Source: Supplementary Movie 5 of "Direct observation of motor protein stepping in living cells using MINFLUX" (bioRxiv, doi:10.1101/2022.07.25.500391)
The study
The authors develop tracking of single fluorophores with MINFLUX, a super-resolution method, and apply it to the motor protein kinesin-1 on microtubules in fixed and living cells.

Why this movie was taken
It is a sample-quality check on a standard widefield fluorescence microscope, not a MINFLUX recording. A live human osteosarcoma (U2OS) cell expresses Halo-K560, a truncated human kinesin-1 (KIF5B 1-560) designed to lack cargo binding and auto-inhibition. The HaloTag is labelled with the far-red dye JF646, so the grey-scale signal reports labelled kinesin. The methods give 0.5 nM dye for live labelling; whether this exact cell had that dose is not stated. Cells were treated with Taxol (10 µM, from one hour before imaging) to stabilise microtubules. Microtubules are not shown as a separate channel. Single panel; 30 ms exposure per frame; printed clock 0.00 to 29.94 s. Scale bar 10 µm. About half of the file's 999 frames may be repeats.

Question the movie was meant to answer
Do the labelled kinesins move in the living, Taxol-treated cell, and if so, how?

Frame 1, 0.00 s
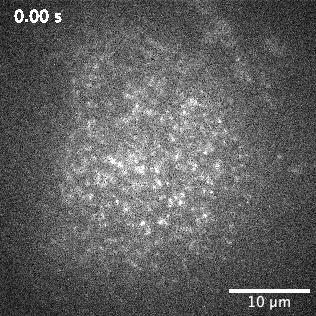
Kinesin-1 is a two-headed motor that spends ATP to walk hand over hand along a microtubule, its centre advancing about 8 nm per ATP, usually toward the plus end, which in many cells points to the periphery. The full-length protein folds its tail back to switch itself off until cargo binds. K560 keeps the heads, neck and part of the stalk, so it can dimerise and walk but should carry nothing and stay switched on. Taxol keeps the tracks from disassembling, so movement here should come mostly from motors rather than from growing and shrinking microtubules. The movie asks whether the labelled motors run in the living cell.

At the start, labelled K560 is scattered through the cell as many small spots over a diffuse haze. A motor walking at roughly 1 µm/s would move only about 30 nm during one exposure and stay sharp, whereas a freely diffusing one would smear out, so the crisp spots are probably motors held on microtubules and the haze unbound or out-of-focus motors. One short row of spots may mark several motors sharing a track or bundle. The signal fades outward, though uneven illumination could contribute. A single frame cannot separate walking motors from stalled ones, or from dye stuck elsewhere.

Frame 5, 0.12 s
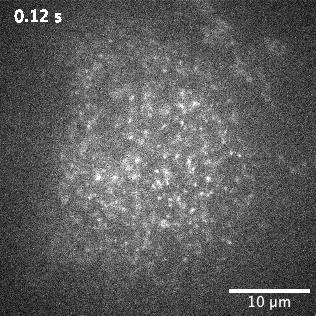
Labelled K560 separates at once into spots that hold and spots that move too fast for kinesin walking. A motor stepping at about 1 µm/s would advance only some 0.12 µm in this interval, less than the width of its own blurred spot, so walking motors should look almost fixed. About half of the brighter spots are found again within 0.25 µm after 60 ms, and about a third are still there in all three exposures, far more than chance overlap would give; the rest vanish while others appear elsewhere.

The lost spots are probably unbound or briefly bound motors diffusing through the cytoplasm and crossing the focal plane, with dye blinking and camera noise adding to the turnover. The spots that hold, including one near the lower edge of the crowded region, are the better candidates for microtubule-bound motors, walking or stalled.

Crisp spots are therefore a mixture of bound and unbound motors. The short row was gone by 0.06 s, so it does not establish a shared track, and over 0.12 s no directed run could be told from a stall.

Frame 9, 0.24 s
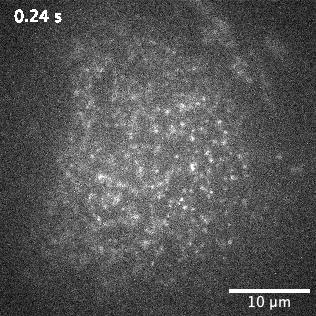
A bound fraction of K560 is becoming easier to separate from a mobile population. About two fifths of the brighter spots stay within a quarter of a micrometre from 0.12 to 0.24 s, several times what chance overlap would give, including the bright ones on either side of the central region and an isolated one below it; the rest change between exposures 60 ms apart, as expected for motors diffusing or binding briefly. Such dwell fits attachment to a microtubule, though walking at about 1 µm/s would shift a motor too little here to tell it from a stalled one.

The diffuse signal, from unbound or out-of-focus motors, weakens across the whole cell and slightly in the empty surroundings too. Bleaching or a lamp change explains this better than motors binding or leaving one region.

Spots now trace a shallow arc below the centre, perhaps along a curved microtubule bundle or the nuclear border. It is clear in this exposure only, so chance alignment remains possible, and no directed run is established.

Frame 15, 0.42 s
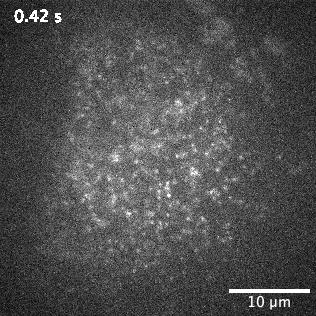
K560 is binding at a few sites while most of it keeps exchanging, and some sites now hold signal longer than a chance pass through focus would. The bright spot right of centre stays in place from 0.24 to 0.42 s, though its bright centre shifts by about 0.6 µm and it changes shape. Walking at about 1 µm/s would cover only 0.18 µm, so several motors swapping within one patch, or a loosely anchored structure, probably fits better than a single run. A spot below and to its right stays sharp at 0.30 and 0.36 s, then dims and spreads by 0.42 s, as if a motor detached, bleached or left focus. The isolated lower spot also persists, now among several neighbours.

The shallow arc largely breaks up by 0.30 s and is gone by 0.36 s, along with the bright spot at its left end, so it gives no evidence of a lasting shared track. Stable dwell supports attachment, perhaps to microtubules, but no directed walking is resolved yet.

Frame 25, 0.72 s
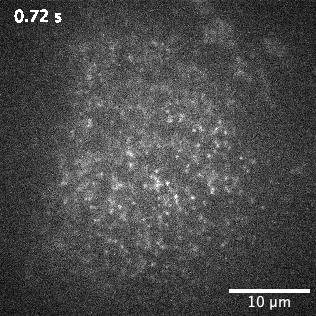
Some K560 now holds its place long enough to separate attachment from fast walking. Three sharp spots barely move: one below the centre from 0.42 to 0.72 s, and two to its right from 0.48 s on. At about 1 µm/s they should have advanced 0.24 to 0.3 µm, slightly more than the roughly 0.15 µm by which their positions can be judged here. They are probably stalled or slow motors, motors walking along the line of sight, or sites where one motor replaces another.

The first of these lies in a slanting row about 4 to 5 µm long, clear from 0.60 to 0.72 s while individual spots in it brighten and fade. It outlasts the earlier alignments, so motors binding along one microtubule or bundle is plausible, though the tracks are unseen.

A different spot, low in the crowded region and right of the centre, has begun to advance one way. It has gained roughly 0.4 µm since 0.24 s, close to walking speed, and is the first candidate run. Elsewhere exchange continues: the bright patch right of centre and the isolated lower spot are lost by 0.60 s, so neither was a lasting site. A broad patch left of centre peaks at 0.66 s and then dims, perhaps by leaving focus.

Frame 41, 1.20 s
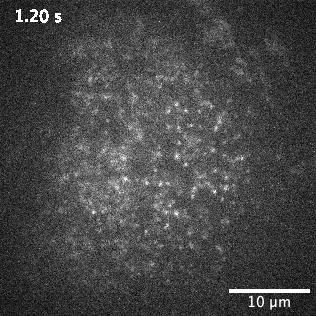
K560 now shows two behaviours side by side: some motors are held at fixed sites and a few walk. Low and right of the centre, the spot that had begun to advance continues in a straight line at about 1 µm/s, gaining roughly another 0.5 µm by 1.20 s as it closes on a spot that stays put. Another, right of the centre, has been moving steadily since 0.60 s at about 0.65 µm/s. Both can be followed through successive 60 ms exposures in small steps of the same sense, as expected for kinesin stepping along a microtubule.

The two sharp spots right of the former row instead stay close to their places, when walking should have carried them nearly 0.5 µm. Three more sites right of centre are present from 0.96 to 1.20 s, shifting by roughly 0.2 µm or less as their brightness changes. Motors stalled at obstacles, rebinding at favoured sites, or labelled material stuck to a fixed structure could explain these.

The slanting row has broken up by 0.84 s, which weakens the single-track reading. A shorter row with the opposite slant appears below centre at 0.84 s and nearby at 1.08 s, then loses its shape by 1.20 s. Elsewhere rapid exchange continues.

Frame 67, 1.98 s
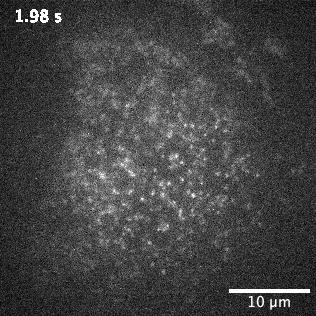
K560 walks toward a site that stays anchored. Just right of the cell's centre, one spot holds its place from 1.20 to 1.98 s, as it has since the start. A neighbour about 1.5 µm away advances toward it in small steps of the same sense, gaining roughly 0.5 µm at 0.6 to 0.7 µm/s. It has kept that straight course since 0.60 s, about 0.9 µm in all. The stationary partner argues against drift of the whole cell, and followed every 60 ms the advance is continuous, so one stepping motor fits much better than motors replacing one another.

A fainter spot seems to follow about 1.5 µm behind along the same line, which would mean two motors sharing one microtubule or bundle. In the upper half another spot moves about as fast from 1.32 s.

The speed matches other live-cell work, where the same truncation averaged 0.83 µm/s in COS cells [PMC2749942].

An elongated site farther toward the right edge of the crowded region lasts the whole interval without clear net travel, more like a stalled motor, repeated binding or stuck dye. Most other signal keeps exchanging: a diagonal row left of centre is clear only at 1.44 s, so it does not establish a track.

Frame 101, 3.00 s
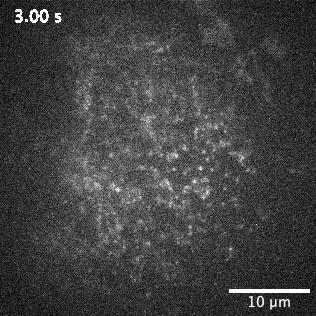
K560 both walks and stalls here. The motor right of the centre keeps walking until about 2.5 s, when it disappears some 0.6 to 0.7 µm short of its fixed neighbour, after roughly 1.2 µm in nearly 2 s. It may have detached, bleached or left focus; the neighbour stays. In the upper-right part of the crowded region a second motor sets off at about 2.3 s and moves in a straight line at about 0.8 µm/s. Left of the centre, another covers about 0.7 µm between 1.98 and 2.70 s. All three head roughly the same way, toward the upper left, as if the tracks they use share a polarity.

Fixed sites are just as clear. The elongated site toward the right edge of the crowded region can be found throughout, within about half a micrometre. A second site, toward the lower left, lights up at about 2.6 s and is then nearly stationary to 3.00 s, so newly occupied sites can also hold signal.

Other spots change between exposures, probably through diffusion, brief binding and focus loss. Short rows appear in the upper half at 3.00 s and may reflect motors along microtubules, but one exposure cannot establish a track. The weaker haze there could be bleaching or a focus change.

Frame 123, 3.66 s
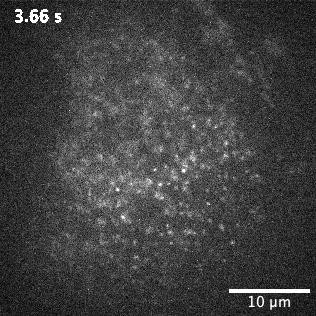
K560 is walking on some tracks while firmly held at other places. In the upper-right part of the crowded region the motor that set off earlier keeps its line, covering about 0.7 µm from 3.00 to 3.66 s. Low and right of the centre a new one starts at about 3.12 s and gains about 0.6 µm by 3.66 s. Both move at about 1.1 µm/s toward the upper left, the usual pace of an active kinesin-1.

The lower-left site behaves quite differently: apart from brief dips in brightness it is occupied throughout in the same place. A weaker site at the upper right of the crowded region stays within about 0.1 µm, whereas a 1 µm/s walk would carry a motor about 0.66 µm. A motor locked on a Taxol-stabilised microtubule and dye stuck elsewhere would look alike, and dye blinking or small focus changes could cause the dips.

Other attachments are shorter: a spot right of centre holds from 3.00 to 3.24 s and is then lost, through release, bleaching or focus change. Several bright spots stand out near the centre at 3.66 s, so exchange or brightness changes continue. The elongated right-hand site weakens, and the upper rows are no longer distinct by 3.66 s.

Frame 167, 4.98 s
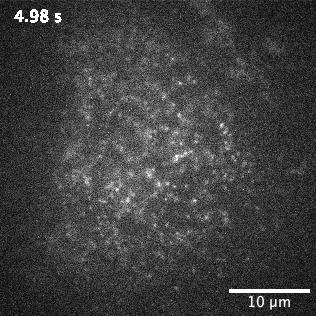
K560 walks past places where other K560 is locked. Below the lower-left site a motor covers about 1.2 µm in a straight line from 3.66 to 4.74 s, at about 1.1 µm/s and heading upward, then is lost. That is a typical single run: the same truncation averaged 0.91 µm per run in live COS cells [PMC2749942]. Near the right edge of the crowded region another moves about 0.8 µm between 4.08 and 4.98 s.

The sharp lower-left site, by contrast, moves by less than about 0.1 µm throughout, which favours a stalled motor or stuck dye.

A site just below centre also holds through the whole interval, as it has since the start, although its brightness fluctuates. A brighter spot lights up 1 to 2 µm to its right near 4.7 s while the first is still there. Two motors side by side, perhaps on one microtubule, therefore fit better than one motor running or hopping between two sites.

A row about 2 µm long near the centre at 4.98 s is too long to be one walking motor's trail in 30 ms. Several motors on a shared track is a guess from one exposure. Elsewhere spots keep exchanging.

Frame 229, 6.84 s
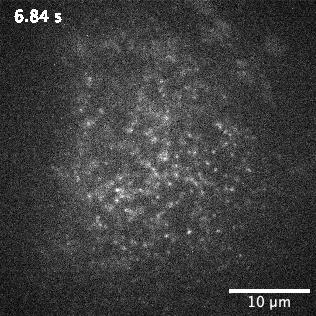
K560 shows both a normal run and a hold far longer than any run. In the upper part of the cell a motor walks about 1.1 µm between 5.70 and 6.78 s, at about 1 µm/s and curving only slightly, while another near the lower edge advances about 0.8 µm from 5.34 s. Kinesin-1 typically runs about 1 µm before detaching [PMC4453223], so these fit a working motor.

The lower-left site stays within about 0.1 µm and is occupied continuously, now for over 4 s since about 2.6 s. A motor locked on its microtubule, or dye stuck to a fixed structure, fits better than walking; rapid rebinding at one spot is still possible.

A second sharp site, below the centre, fills at about 5.3 s and then stays occupied in place to 6.84 s, so a new arrival can lock as firmly as the older ones. Whether it is a walking motor that stalled or one that bound from solution is not shown.

The short central row has lost its shape by 5.28 s, though the area stays patchily occupied to 6.54 s, so it does not establish a shared track. Many other motors exchange faster than walking allows.

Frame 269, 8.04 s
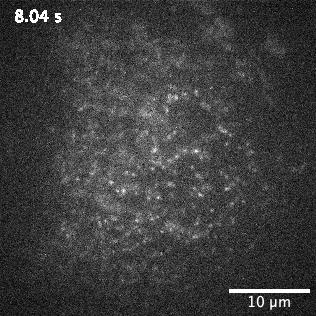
K560 walks on several tracks at once while its locked sites stay filled. Right of the centre a spot sits still briefly at about 7.1 s, then moves off in a straight line and gains about 1 µm by 8.04 s. A second, left of and below the centre, covers about 1 µm between 6.84 and 7.80 s, and a third near the lower edge moves more slowly, at about 0.7 µm/s. All go upward or toward the upper left, so the microtubules in use probably share an orientation.

Spots right of centre also lie within a gently curved row about 5 µm long at 8.04 s. Some of its positions were occupied at 7.68 and 7.80 s, so repeated binding along one microtubule or bundle is plausible. A sharper row above centre at 7.68 s is gone 0.12 s later, so chance alignment remains possible for either.

The lower-left site dims somewhat around 7 s but does not leave its place, and a brighter spot lies about 0.7 µm away at 8.04 s. A site just below centre also stays put, when walking should cover 1.2 µm. Blinking of one stalled motor would explain the dips; stuck dye cannot be excluded.

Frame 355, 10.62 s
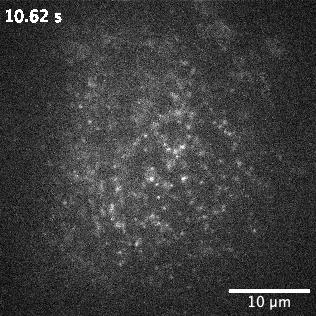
K560 gives some of its clearest walking yet beside motors that stay put. The brightest spot of the curved row does not fade in place: it walks off toward the upper left, covering nearly 1.5 µm by 9.60 s at about 0.9 µm/s. The row therefore breaks up partly because a motor leaves it. Low and right of the centre another keeps a straight line throughout, about 2 µm by 10.62 s at roughly 0.75 µm/s. From 9.78 s a motor left of the centre and one toward the right edge each add about 0.8 µm at 1 µm/s, again toward the upper left. The straight paths and shared direction fit plus-end walking along similarly oriented microtubules, though the tracks are unseen.

Two sites stay filled for the whole interval, within about 0.1 to 0.2 µm: the lower-left one, now held for about 8 s, and the sharp one below the centre, held for over 5 s. A 1 µm/s walk would have covered about 2.6 µm, so rigor-like stalling on a microtubule or stuck dye remains likelier there.

At 10.62 s spots line up for about 8 µm left of and above the centre, with a shorter branch descending to its right; this rests on one moment.

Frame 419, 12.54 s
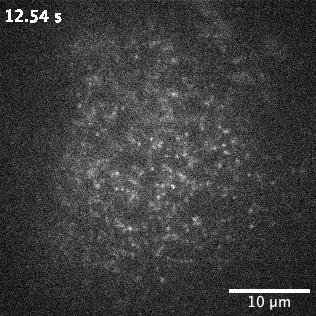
K560 keeps walking in the right half of the crowded region while its locked sites remain filled. A motor near the right edge starts at about 11.8 s and covers about 0.9 µm by 12.54 s, at roughly 1.1 µm/s toward the upper left. Another in the upper half moves about 0.8 µm from 11.22 to 12.24 s. Both hold a straight course through successive exposures, as stepping along a microtubule should.

The lower-left site stays within about 0.1 µm, bringing its continuous occupancy to nearly 10 s, and the sharp site below the centre is equally steady, now filled for over 7 s. One walk at 1 µm/s would have covered about 1.9 µm, so a locked motor or stuck dye remains likelier than stepping at these two. A third site, about 2 µm up and right of the latter, persists throughout within about 0.2 µm, brightest at 11.88 and 12.54 s.

Signal also gathers about 1 µm above the lower-left site from 11.58 s, perhaps motors binding locally or entering focus.

The long row and its branch break up by 11.28 s, so they establish no lasting track. A faint arc about 3 µm long near the lower edge at 12.54 s could be several motors on one microtubule, but it rests on one exposure.

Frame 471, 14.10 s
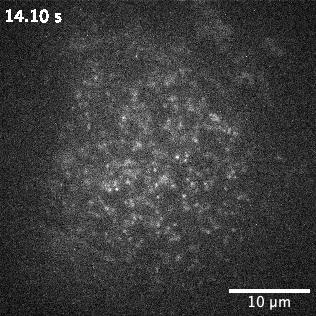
K560 walks along a row that other motors also occupy, the best sign so far of a shared track. At the upper right of the crowded region, spots gather from 13.08 s and form a similarly slanted row at 13.56 and 14.10 s, eventually about 4 µm long. One of them starts at about 12.8 s near the outer end and moves along the row toward the upper left, covering about 1.4 µm by 14.10 s at roughly 1.1 µm/s. A second follows the same line ahead of it from about 13.4 s, and other spots in the row stay fixed. Walking and stalled motors on one microtubule or bundle would explain this, though the track itself is unseen. Near the right edge another motor covers about 1.5 µm.

The lower-left site stays within about 0.1 µm, now filled for over 11 s, which strengthens the case for a rigor-like motor or stuck dye. A site just right of centre also holds throughout. The sharp one below the centre goes dark for a few tenths of a second near 13.7 s and returns in place, as blinking or rebinding would do.

A spot about 2 µm above the lower-left site is fixed to 12.84 s, then lost by 13.08 s. The lower arc is gone by 12.84 s.

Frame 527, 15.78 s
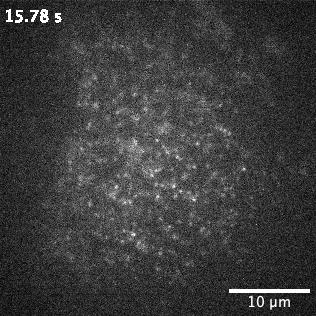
K560 walks freely between places where it is locked. Above and left of the centre a motor sets off at about 14.6 s and covers about 1.1 µm by 15.78 s at nearly 1 µm/s. Right of the centre another moves about 1.1 µm from 14.40 to 15.54 s, and a bright one just beside it starts at about 15.0 s. All head toward the upper left, in straight lines, as motors on similarly oriented microtubules would.

The lower-left site stays filled within a few tenths of a micrometre, extending its occupancy to about 13 s. Another, below the centre, is equally fixed, and the one just right of centre has not moved since the start of the movie. Motors walking in this plane at 1 µm/s would have advanced about 1.7 µm, so stalling, tight rebinding or stuck dye remains likelier there.

The lower-left site flares at 14.94 s with a tail pointing away from the centre, then dims by 15.24 s. A second labelled motor or small cluster may have joined briefly; the tail is too long for walking during 30 ms.

The upper-right row recurs, shortened, at 15.48 and 15.78 s, favouring one lasting microtubule or bundle. By contrast, a tight hook and a slanting row at 14.40 s are gone by 14.64 s.

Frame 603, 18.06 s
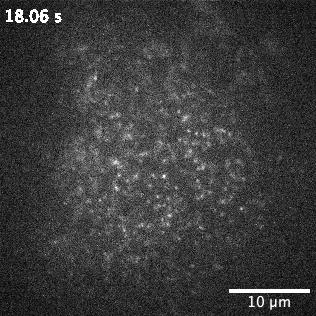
K560 makes its longest runs so far just as two long-held sites go dark. Upper right of the centre a motor starts at about 16.3 s and covers about 1.4 µm by 18.06 s without a pause, at 0.8 µm/s. Toward the lower left another walks about 2 µm in the same 2 s. Both move toward the upper left.

The site just right of centre, fixed since the start, disappears within about 0.2 s near 16.2 s, and the one just below centre is lost near 17.5 s. Such abrupt loss after a constant signal fits a single dye bleaching, or one motor finally letting go, better than a large lump of stuck label.

A third held spot, just left of and above that one, gives way differently. After more than 14 s near one place it slides over 1 µm toward the lower right at about 0.5 µm/s, then stops by about 17.6 s. This opposes the usual direction, so a released motor on an oppositely oriented microtubule, or a moving filament carrying a locked motor, are both possible.

The lower-left site and the sharp one below the centre stay filled. The upper-right row reappears at 16.56 and 18.06 s, and an upper-left streak keeps its place from 17.28 s, both favouring lasting microtubules.

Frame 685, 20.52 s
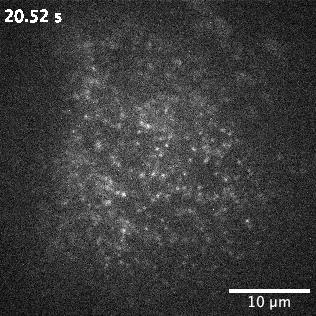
K560 sends several motors along closely spaced paths in the upper-right part of the crowded region. The long run begun earlier ends at about 19.7 s, after some 2.7 µm in 3.5 s, well beyond the roughly 1 µm average run. Alongside it a second motor covers about 1.2 µm to 19.50 s, and a third walks about 1.75 µm from 18.42 to 19.98 s at 1.1 µm/s. All go the same way, so a bundle of like-oriented microtubules is plausible there.

A pair of places near the centre stays occupied, about 1.3 µm apart, each within about 0.2 µm. A single 1 µm/s walk would have crossed that gap, so stalled motors or tight rebinding, perhaps on one filament, remain likelier.

The lower-left site is no longer quite fixed: its signal creeps by about 0.5 µm away from the centre, or roughly 0.2 µm/s, smoothly rather than by a jump. A bending or sliding filament carrying a locked motor, or very slow stepping, fits this better than replacement by a neighbour.

At the upper-left streak a spot creeps downward at about 0.5 µm/s, against the usual direction, so either the tracks there differ in polarity or the filament itself moves. The upper-right row recurs at 18.48 and 19.68 s.

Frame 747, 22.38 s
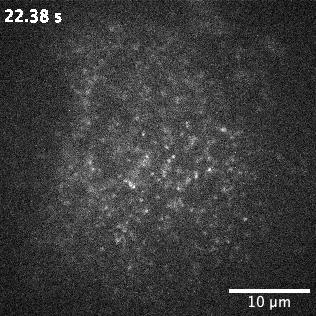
K560 continues to walk while a few places stay filled. Below and right of the centre a motor covers about 1.8 µm from 20.52 to 22.38 s, in a straight line at nearly 1 µm/s. Right of and above the centre another walks about 1 µm until 21.84 s, and near the top of the cell a third covers about 1.3 µm at 0.7 µm/s. All head toward the upper left, like most earlier runs, so the preferred direction is a stable property of the tracks.

The pair near the centre keeps its roughly 1.3 µm spacing, giving over 4 s of joint occupancy. One site in the upper-right row also stays within about 0.2 µm throughout, although a 1 µm/s walk would cover nearly 1.9 µm. Stalled motors, tight rebinding or stuck dye still fit these sites best.

Left of centre, the brightest spot changes place by about 1.7 µm between 22.08 and 22.38 s, over 5 µm/s, which suggests replacement rather than stepping. Motors crowd beside the pair at 21.48 s, then thin out by 21.72 s. Roughly parallel slanting rows at 22.38 s may trace neighbouring microtubules, but rest on one exposure.

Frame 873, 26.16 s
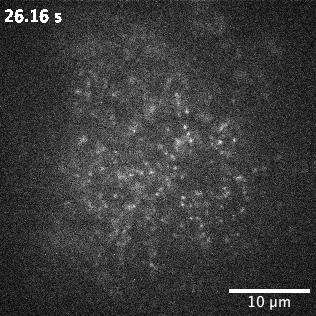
K560 walks along the steep row right of and above the centre, which makes a shared track there more than an alignment. The row, up to about 6 µm long, begins to show at 24.24 s and recurs at 24.90, 25.56 and 26.16 s. Within it one spot moves about 1 µm toward the row's upper end from about 24.0 to 25.1 s. Another sits fixed in it from about 25.4 s, and a third has started upward by 25.9 s. Walking and stalled motors on one Taxol-stabilised microtubule or bundle would fit, though the filament is unseen.

Elsewhere a motor left of and below the centre covers about 2.2 µm between 22.80 and 25.14 s at nearly 1 µm/s, and one near the lower edge walks about 1.1 µm from 24.36 to 25.56 s, both toward the upper left. Others move more slowly, such as one left of centre at 0.6 µm/s from 22.74 to 24.60 s.

Held motors persist too: the upper-right site stays within about 0.5 µm, and the sharp one below the centre is filled until it goes dark near 26 s, by release, bleaching or blinking.

The parallel rows lose their shape by 23.04 s, so they establish no tracks, and two bright spots seen then are gone by 23.64 s.

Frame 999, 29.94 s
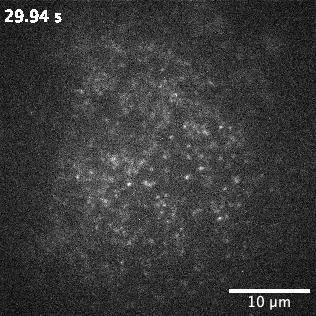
K560 ends the movie as it has behaved throughout, walking along some tracks and locked at other places. In the steep row one motor keeps moving toward the row's upper end, about 1.4 µm from 26.16 to 27.84 s at about 0.85 µm/s, while a site lower in the same row stays fixed within about 0.2 µm to 29.94 s. Motion and stalling along one line make a shared microtubule or bundle likely, though it is unseen. Spots elsewhere in the row thin out by 28.08 s, perhaps through release, bleaching or focus loss. Toward the lower left another motor walks about 1.2 µm from 26.16 to 27.60 s.

The sharp site below the centre, filled for most of the past 20 s, is dark from about 26 to 28.3 s and then lights up again in the same place. Long blinking, or a fresh motor binding at a favoured spot, would explain that return. The upper-right region also keeps a site in place throughout.

Many other motors still exchange: a V-shaped alignment at 28.08 s and a slanting row from the centre toward the upper right at 29.28 s are each lost soon after.

The movie thus supports directed walking at kinesin speed by some K560, rapid exchange by much of the rest, and a set of long-held sites.

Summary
Kinesin-1 walks along microtubules by spending ATP. K560 keeps the heads and dimerising stalk but lacks auto-inhibition and cargo binding, and Taxol stabilises its tracks. Here labelled K560 shows three behaviours at once. Much of it exchanges within 60 ms, too fast for stepping, probably by diffusion, brief binding and focus loss; about half of the brighter spots survive one such interval. Some walks: about 100 straight runs of at least 0.7 µm can be followed through the movie, far more than chance links would give, with a median speed near 0.86 µm/s. The first clear one advances about 1.2 µm from 0.60 to 2.52 s beside a fixed neighbour; the longest covers about 2.7 µm from 16.26 to 19.74 s. The rest is held, with some 15 to 25 places occupied for seconds at any moment. A lower-left site is filled from 2.6 s to about 22 s, creeping from about 15 s; one right of centre lasts from the start to 16.2 s and then vanishes abruptly. Motors walk along rows at the upper right (12.8 to 14.3 s) and in a steep line (from 24.0 s), suggesting shared but unseen microtubules.

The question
Yes. Labelled kinesins move in the living, Taxol-treated cell, and some walk. Runs are straight and continuous through successive exposures, mostly 0.7 to 1.0 µm/s and about 1 to 2 µm long; shorter ones are hard to tell from diffusion and are undercounted. In live COS cells the same truncation averaged 0.83 µm/s and 0.91 µm per run, alongside free diffusion [PMC2749942]. Neighbouring fixed sites rule out drift of the whole cell as the cause. Walking is not the only state: other motors exchange too fast for stepping, and some stay put far longer than a typical run. Crowding means some individual links may be wrong, and 8 nm steps are far below what this microscope resolves.

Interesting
1. Most runs share a direction: of 82 runs longer than 0.8 µm, 77 go upward, usually toward the upper left. Kinesin-1 walks to plus ends, so the microtubules it uses here are probably mostly parallel. A few runs near the upper-left edge go the other way. Confidence in the bias is high, in its cause moderate. Imaging growing plus ends before Taxol, together with the whole cell outline, would test it.

2. K560 occupies some places for 10 s or more. Abrupt losses, as at 16.2 s, suggest single dyes, and the site below the centre returns after about 2 s of darkness. Motors in rigor, obstacles, favoured rebinding sites or stuck dye could explain this. Recurrence is fairly certain, its cause is not. Dye-only cells, a non-binding K560 mutant and a rigor mutant, with bleaching-step counts, would separate these.

3. Some held spots creep, or slide after many seconds, at up to about 0.5 µm/s and often against the main direction, as near the centre at 15 to 17.6 s. Locked motors riding on a bending or sliding microtubule, or slow stepping on oppositely oriented tracks, could do this. Confidence is low to moderate. Imaging microtubules alongside would tell. In Taxol-treated U2OS cells most microtubules become acetylated and bind rigor kinesin-1 [PMC9998657], so many tracks could hold such motors.

